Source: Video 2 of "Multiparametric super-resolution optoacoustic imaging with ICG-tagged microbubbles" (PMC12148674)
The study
The authors make air-filled polyvinyl alcohol microbubbles coated with the light-absorbing dye indocyanine green (ICG), and test them as an injectable contrast agent for optoacoustic (OA) imaging, in which pulsed light is absorbed and the resulting ultrasound is detected.

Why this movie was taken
It is part of the in vivo brain imaging. A nude mouse, head fixed, received 100 µL of ICG-coated microbubbles (about 5 × 10^8 per mL) in the tail vein. OA images were acquired at 800 nm, 100 per second for 3 min, with a 512-element spherical array. Blood also absorbs at this wavelength. Two panels: left, "OA", the images before the filter; right, "SVD OA", the sequence after singular value decomposition filtering, meant to remove tissue clutter and high-frequency noise and keep fast-moving signals. Both use a black-red-yellow display, apparently brighter for stronger signal; no colour bar. No clock or scale bar is printed; the playback rate and the part of the recording shown are not stated.

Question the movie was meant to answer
What signals are seen in the brain before and after filtering, where are they, and how do they change from frame to frame?

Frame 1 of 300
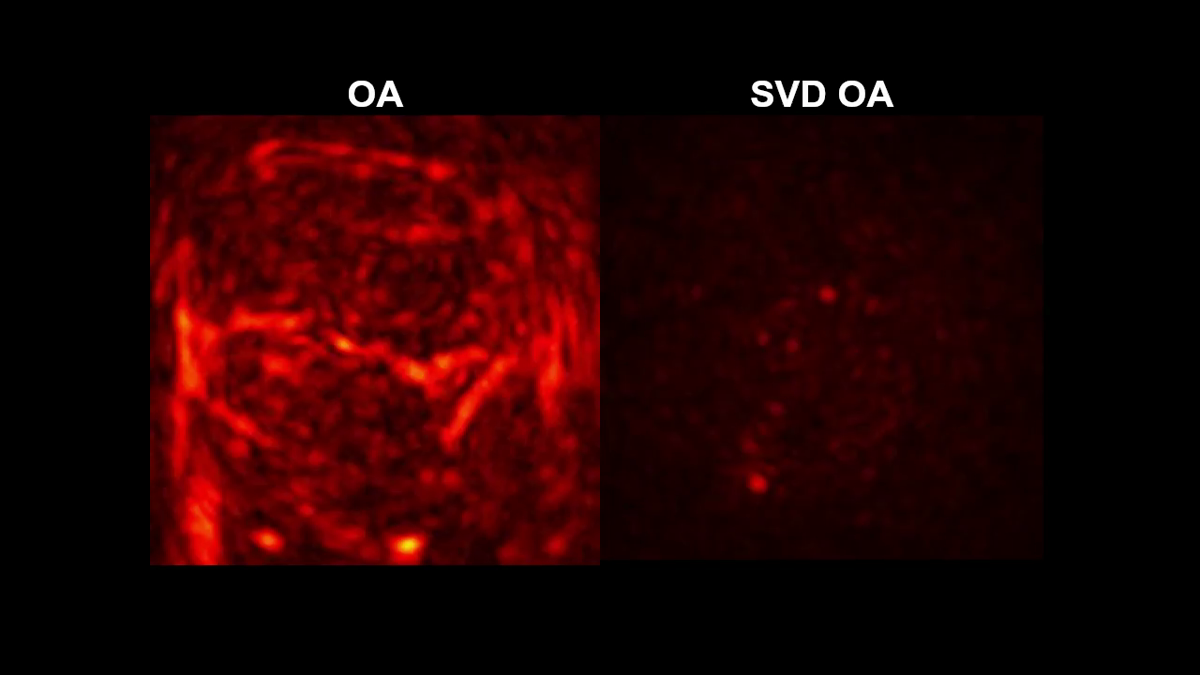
The mouse brain is supplied by a dense, branching vascular tree: arteries feed capillaries, which drain through veins into large sinuses beneath the skull. Red cells fill these vessels, and at 800 nm oxygenated and deoxygenated haemoglobin absorb almost equally, so the unfiltered signal mostly reports where blood is pooled, not how oxygenated it is. ICG-coated microbubbles injected into a tail vein pass through the heart and lungs before reaching the head, where each should act as a small, strongly absorbing particle carried by the plasma. The experiment asks whether such particles stand out from the blood around them and can be followed as they flow.

In this frame, blood in the larger vessels of the head dominates before filtering, as a jagged band across the head with oblique branches and long tracts along both sides. The band could be arterial or venous: neither this single wavelength nor a still frame decides, and the orientation is not given. Filtering removes this persistent blood and tissue signal and leaves a few compact spots, two clearly stronger than the rest, within the central head region. These are candidate microbubbles or small clusters already in the circulation; their apparent size reflects imaging resolution. One frame cannot show flow, so passing particles and residual fluctuations remain indistinguishable.

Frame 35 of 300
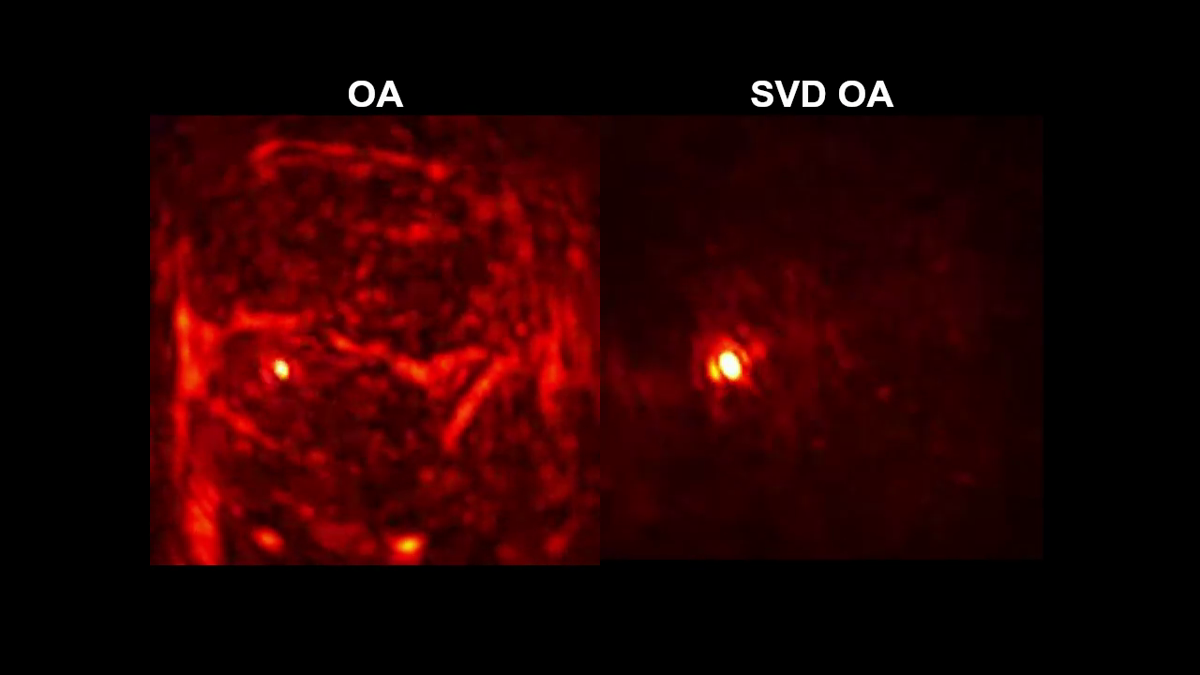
Blood is carrying a very strong absorber inward from the lateral tract, most likely a cluster of ICG-coated microbubbles or an unusually dye-rich one. Two frames ago a weaker filtered spot lay at the tract; one frame ago a very strong one lay just inside it, near the band's limb, already outshining blood before filtering; now it lies farther toward mid-head, over a small standing patch of blood signal rather than a resolved large vessel. A weaker absorber had just left the same tract, crossed the band's limb and continued beyond it, so blood from here probably takes at least two routes. The surrounding vessels barely change, which argues against a general rise in blood volume or illumination. The halo and streaks are probably reconstruction artefacts, not dye spreading into tissue.

Before this, the filtered signal was mostly weak. The two strongest opening spots hardly moved for several frames, so some sources are slow or fixed, or are filter residue. Around frames 14-16, however, an absorber entered the oblique branch on the opposite side from its lateral end, appeared at mid-branch as two spots, then lay past its visible end. That order fits particles carried by flow down the branch, away from the band.

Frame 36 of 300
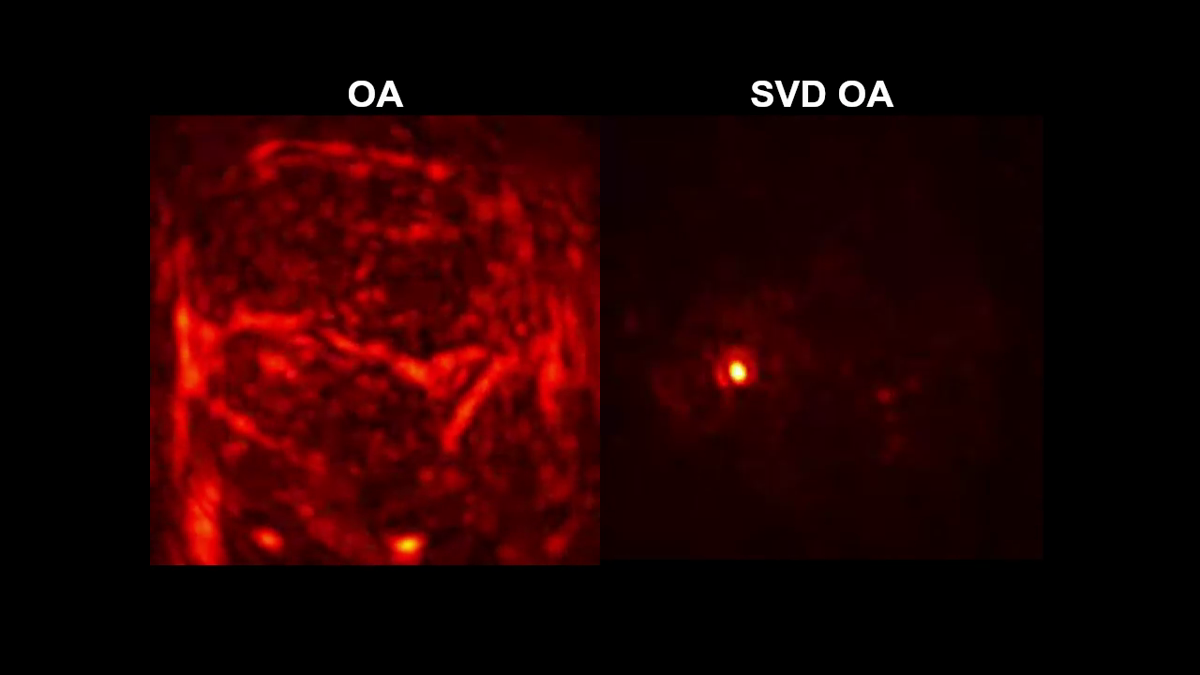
The strong absorber has slowed abruptly and lost most of its unfiltered signal within one frame. Its previous two moves each carried it several spot widths inward from the lateral tract; this one covers less than its own width, still toward the centre of the head and away from the transverse band. Before filtering, its bright point is gone and only the patchy blood signal that was there beforehand remains, so no strong fixed absorber is left. The transverse band and lateral tracts are essentially unchanged, which makes a general loss of illumination or blood signal unlikely.

After filtering, a smaller, weaker spot persists. Blood may have carried the bubble or cluster into a narrower branch or deeper, where less light reaches it; other absorbing particles imaged in mouse brain also vanish suddenly, attributed to entering dimly lit regions (PMC10275987). Dispersal, loss of dye absorption, a second weaker particle or an imprint left by the filter could look similar. The halo shrinks with the core, supporting its reading as an artefact. The inward direction rests on the run of positions rather than on this small step, and speed remains uncertain.

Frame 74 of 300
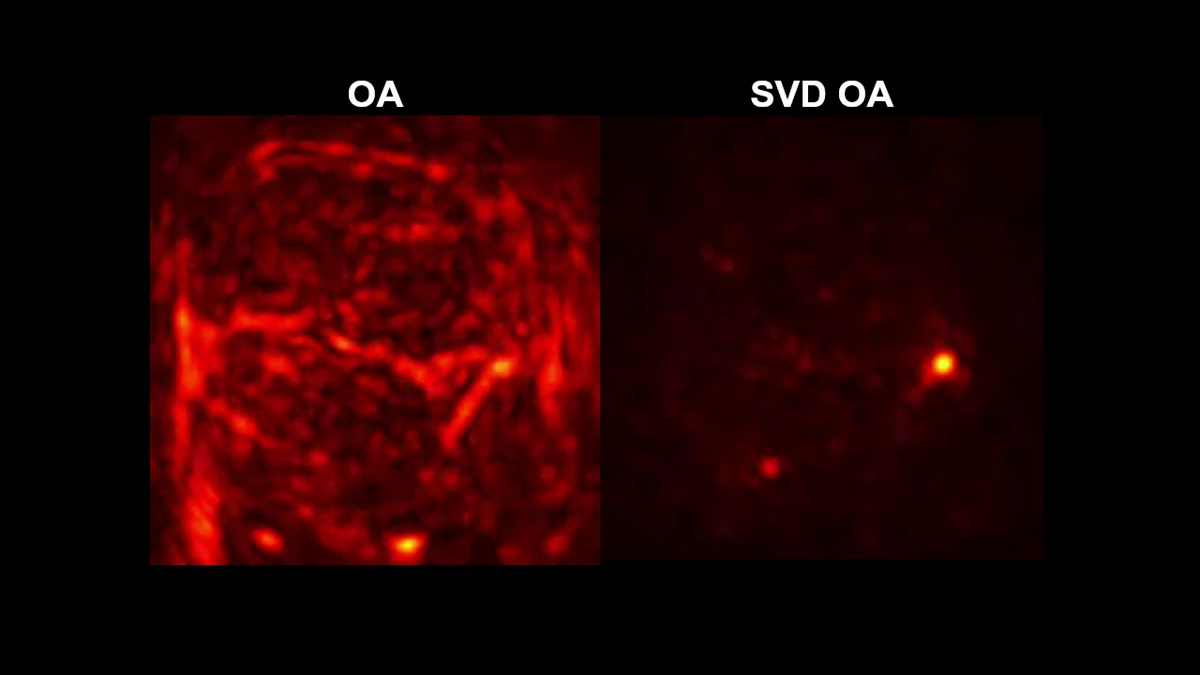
Blood now carries another strong absorber, probably an ICG-coated microbubble or small cluster, into the oblique branch on the opposite side of the head from the first. One frame ago a moderate spot lay beyond the branch's upper end, toward the lateral tract; now a strong one lies where the branch meets the transverse band, with a local rise in unfiltered blood signal and a faint filtered tail along the branch. Entry from the lateral side is the simplest reading. A pair of absorbers had just made this journey: both were at the upper end at frame 69, at and just past the lower end at 70, and farther on at 71. That order gives flow down the branch, away from the band. Two new spots then appeared beside the lateral tract, and one lay far along the tract in the next frame, probably in a separate vessel.

The first absorber's filtered signal faded within about two frames and no extra unfiltered signal remained, so nothing strong lodged there. Around frames 57-60, another absorber moved along the short transverse segment toward the first absorber's side, slowing as it faded. A weaker spot now on that side has no clear counterpart before filtering, and may be a fainter particle or residual fluctuation. The bright, fixed absorbers at the edge of the head leave no filtered signal, so strong absorption alone does not explain the spots.

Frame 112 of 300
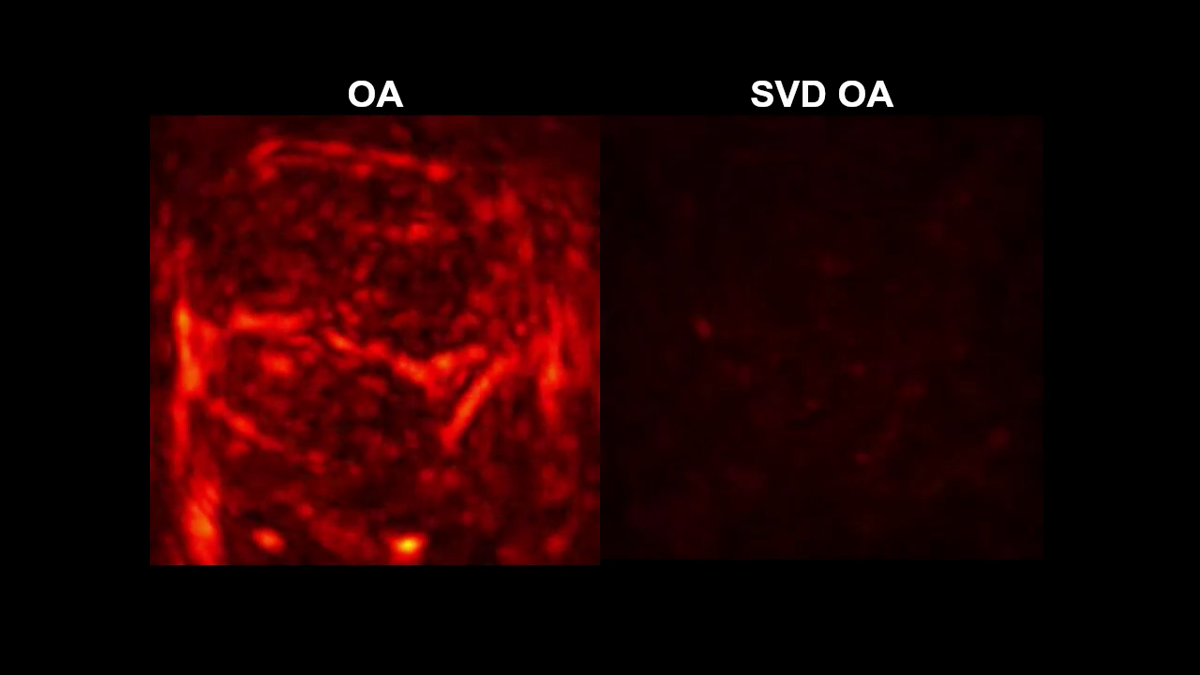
Blood carried the second strong absorber down the oblique branch and out past its visible end. Over the next four frames it lay at mid-branch, at the lower end, then twice progressively beyond it, bright before filtering at first and dimming as it went. The branch is back to ordinary blood level, so it did not lodge there. On the first absorber's side, a moderate absorber meanwhile moved from near the lateral tract across the band's limb and beyond it, repeating an earlier course.

A further strong absorber then took another route. At frame 88 it lay on the band's lateral arm by the junction, and one frame later at the band's angle, raising the unfiltered signal in both places; it then slowed toward mid-band as its filtered signal faded. Blood reaching the junction region therefore appears able to follow either the oblique branch or the band, although vessels overlapping in depth could look the same. A weak filtered spot lingered near mid-band for several frames, which could be a slow or deeper particle or a filter imprint. Only weak signals followed, including a slow spot near the branch's lower end. Now a faint spot lies on the band's opposite limb and a dim trace follows the branch, too weak to separate from vessel pulsation or uneven red-cell flow.

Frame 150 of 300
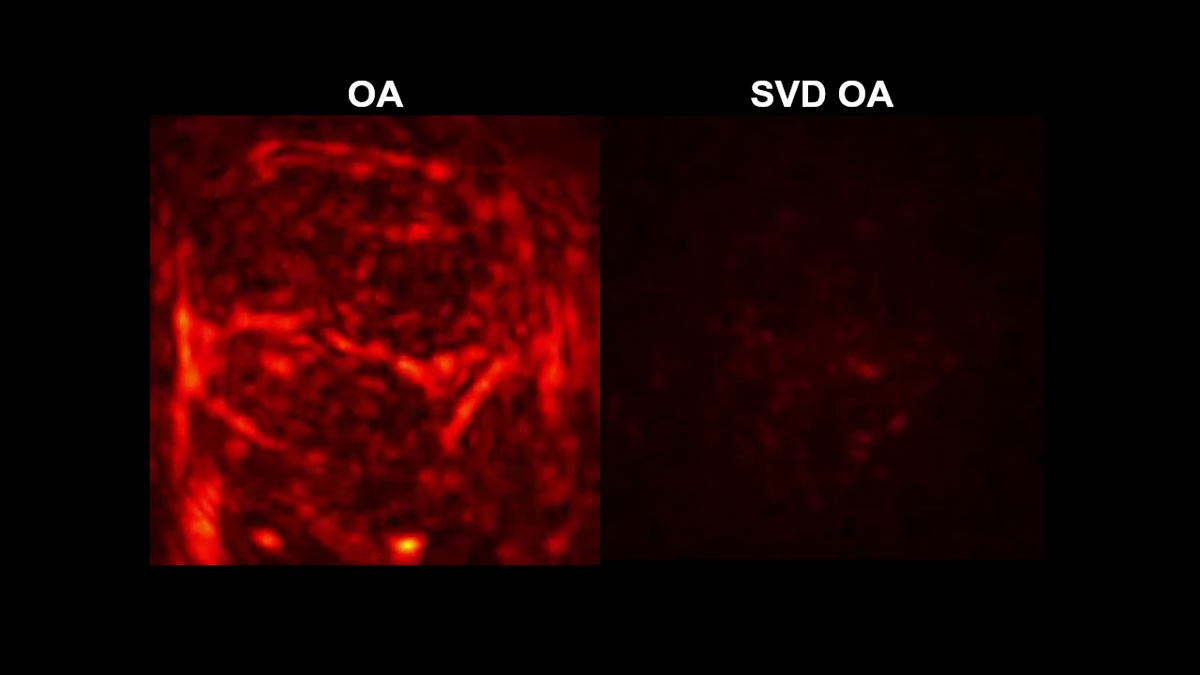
Blood keeps delivering absorbers, probably ICG-coated microbubbles or small clusters, and several can be followed from frame to frame. The strongest appeared at the short transverse segment at once after the last note, stepped off it toward mid-head, then crept on and faded over about six frames. It may have entered a narrower or deeper vessel. Weak spots around the junction and band followed.

Later, a compact group lit up on and behind the band's opposite limb. Two of its spots moved inward in single steps, so blood on that side seems to flow toward the middle, as on this one. At frame 144 a spot lay in the upper oblique branch. One frame later one spot lay well past the branch's far end, which fits descent, and another lay beside the junction; the second then moved inward to the band's angle, with a clear rise in unfiltered signal, and slowed there before fading. The order of these steps favours flow over a pulsating vessel, although the weakest links could join separate particles.

The current frame keeps only weak spots, on the band and near the oblique branch's far end. The unfiltered vessels are otherwise unchanged, giving no sign of a general shift in blood volume.

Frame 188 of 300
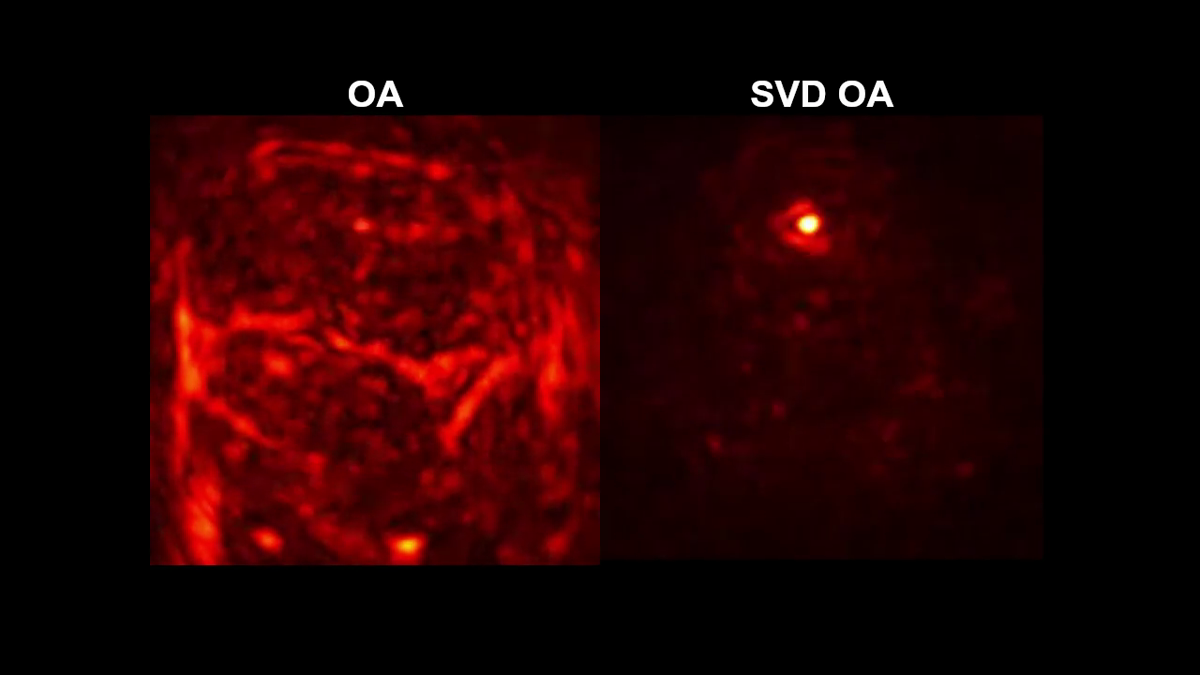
Blood carried strong absorbers along two transverse routes, probably ICG-coated microbubbles or clusters. First, a moderate spot in the upper oblique branch was followed one frame later by one past its lower end, another descent. A moderate signal then lingered beside the junction for about ten frames. From near the same place a much stronger absorber emerged, held almost still for three frames, then moved along the transverse band: at frames 169 to 171 it lay at the band's angle, near its middle, then in the opposite half, bright before filtering throughout. It was gone one frame later. Flow in this path therefore runs inward from the junction and on past mid-band. The lingering signal could be the same particle in a slow or depth-directed stretch, or an unrelated one.

Activity then shifted to the short transverse segment between the band and the arched vessel. A weak spot crossed it and turned toward the arched vessel. One frame ago a strong filtered spot lay within the segment; now a very strong one shines farther along, toward the first absorber's side. Before filtering it adds only a small point of roughly blood-like strength, so filtering makes it stand out. The shared direction suggests a perfused vessel flowing that way.

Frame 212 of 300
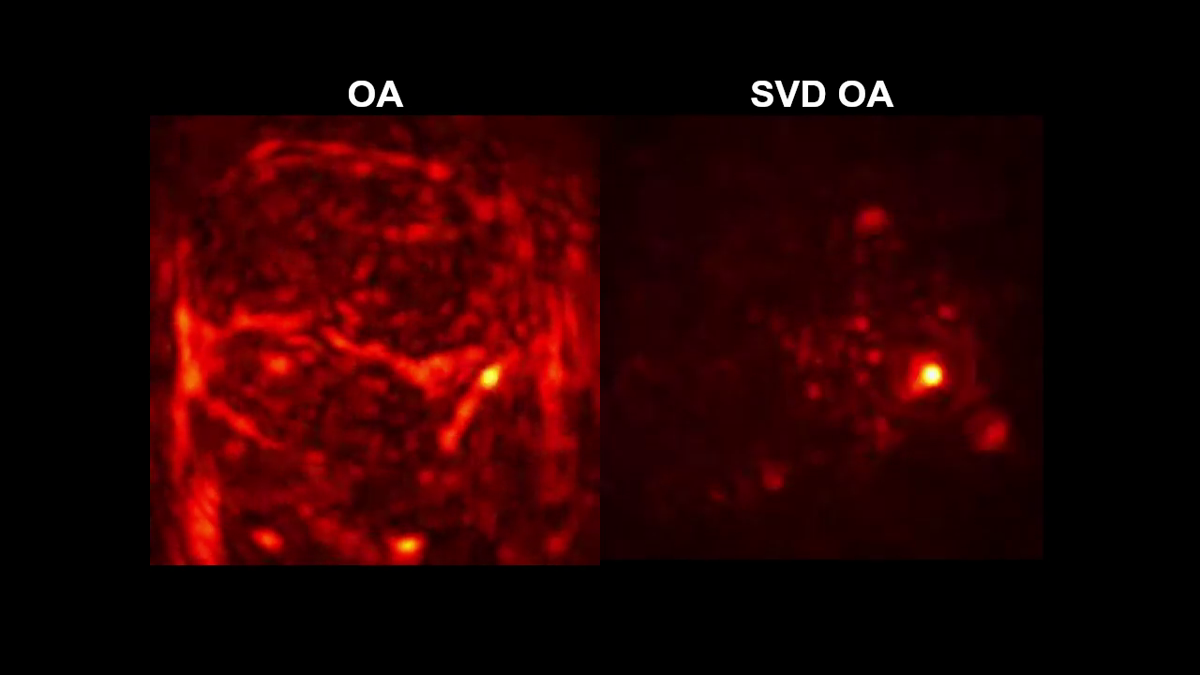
Blood continues to deliver absorbers to the transverse band and oblique branch, and more of them are visible at once than in most earlier moments. The absorber in the short transverse segment did not simply vanish: it stepped farther toward the first absorber's side, brightened before filtering, then turned toward the arched vessel and faded over the next frames. After a quieter phase, a moderate spot moved from beside that segment toward mid-head, where no vessel is resolved, and slowed.

An absorber near the oblique branch's lower end then lay well past it one frame later. Next, two absorbers, probably ICG-coated bubbles or small clusters, followed each other inward along the band about two frames apart. Each passed from beside the junction to the band's angle with its own rise in unfiltered signal; the leader continued inward, while the follower dimmed near the angle. Close succession therefore explains the repeated brightening better than one lingering cluster. A stronger absorber now sits in the upper oblique branch, bright even before filtering, with a filtered tail along the vessel. It is more likely a new arrival than something carried outward from the band, because a weaker spot lies inward of the one seen there a frame ago. Weaker spots return on the short segment and near the lateral tract, while the larger vessels otherwise keep their pattern.

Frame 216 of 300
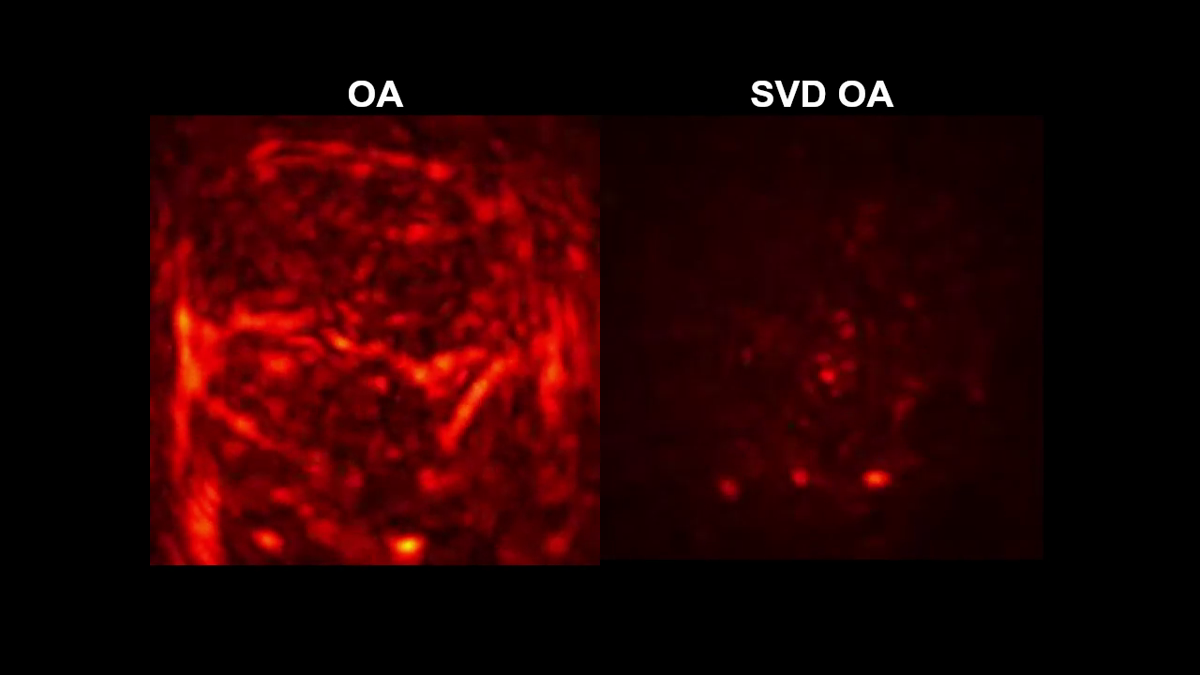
Blood carries two absorbers down the oblique branch in quick succession, away from the transverse band. The strong one left the upper branch within one frame, and a spot appeared just past the branch's far end, then a weaker one farther away. Behind it, a weaker spot beside the lateral tract was followed by a strong absorber at mid-branch, which brightened the unfiltered vessel too, then by spots at the far end and, now dimmer, beyond it. Four ordered positions make an ICG-coated bubble or cluster moving with blood far more likely than vessel pulsation, and point to supply from the branch's lateral end, although separate particles remain possible, especially across the larger jumps.

This repeats the direction of earlier passages along this vessel. Blood feeding it from the side makes it more likely to be a supplying or through vessel than a tributary collecting blood for the band, which may instead share its source or overlap it in projection. Continued spots past the visible end show that the perfused path probably extends there. On the opposite side, behind the band, a weak spot also stepped inward over the last three frames, faint but present before filtering. Weak spots behind mid-band form no clear path.

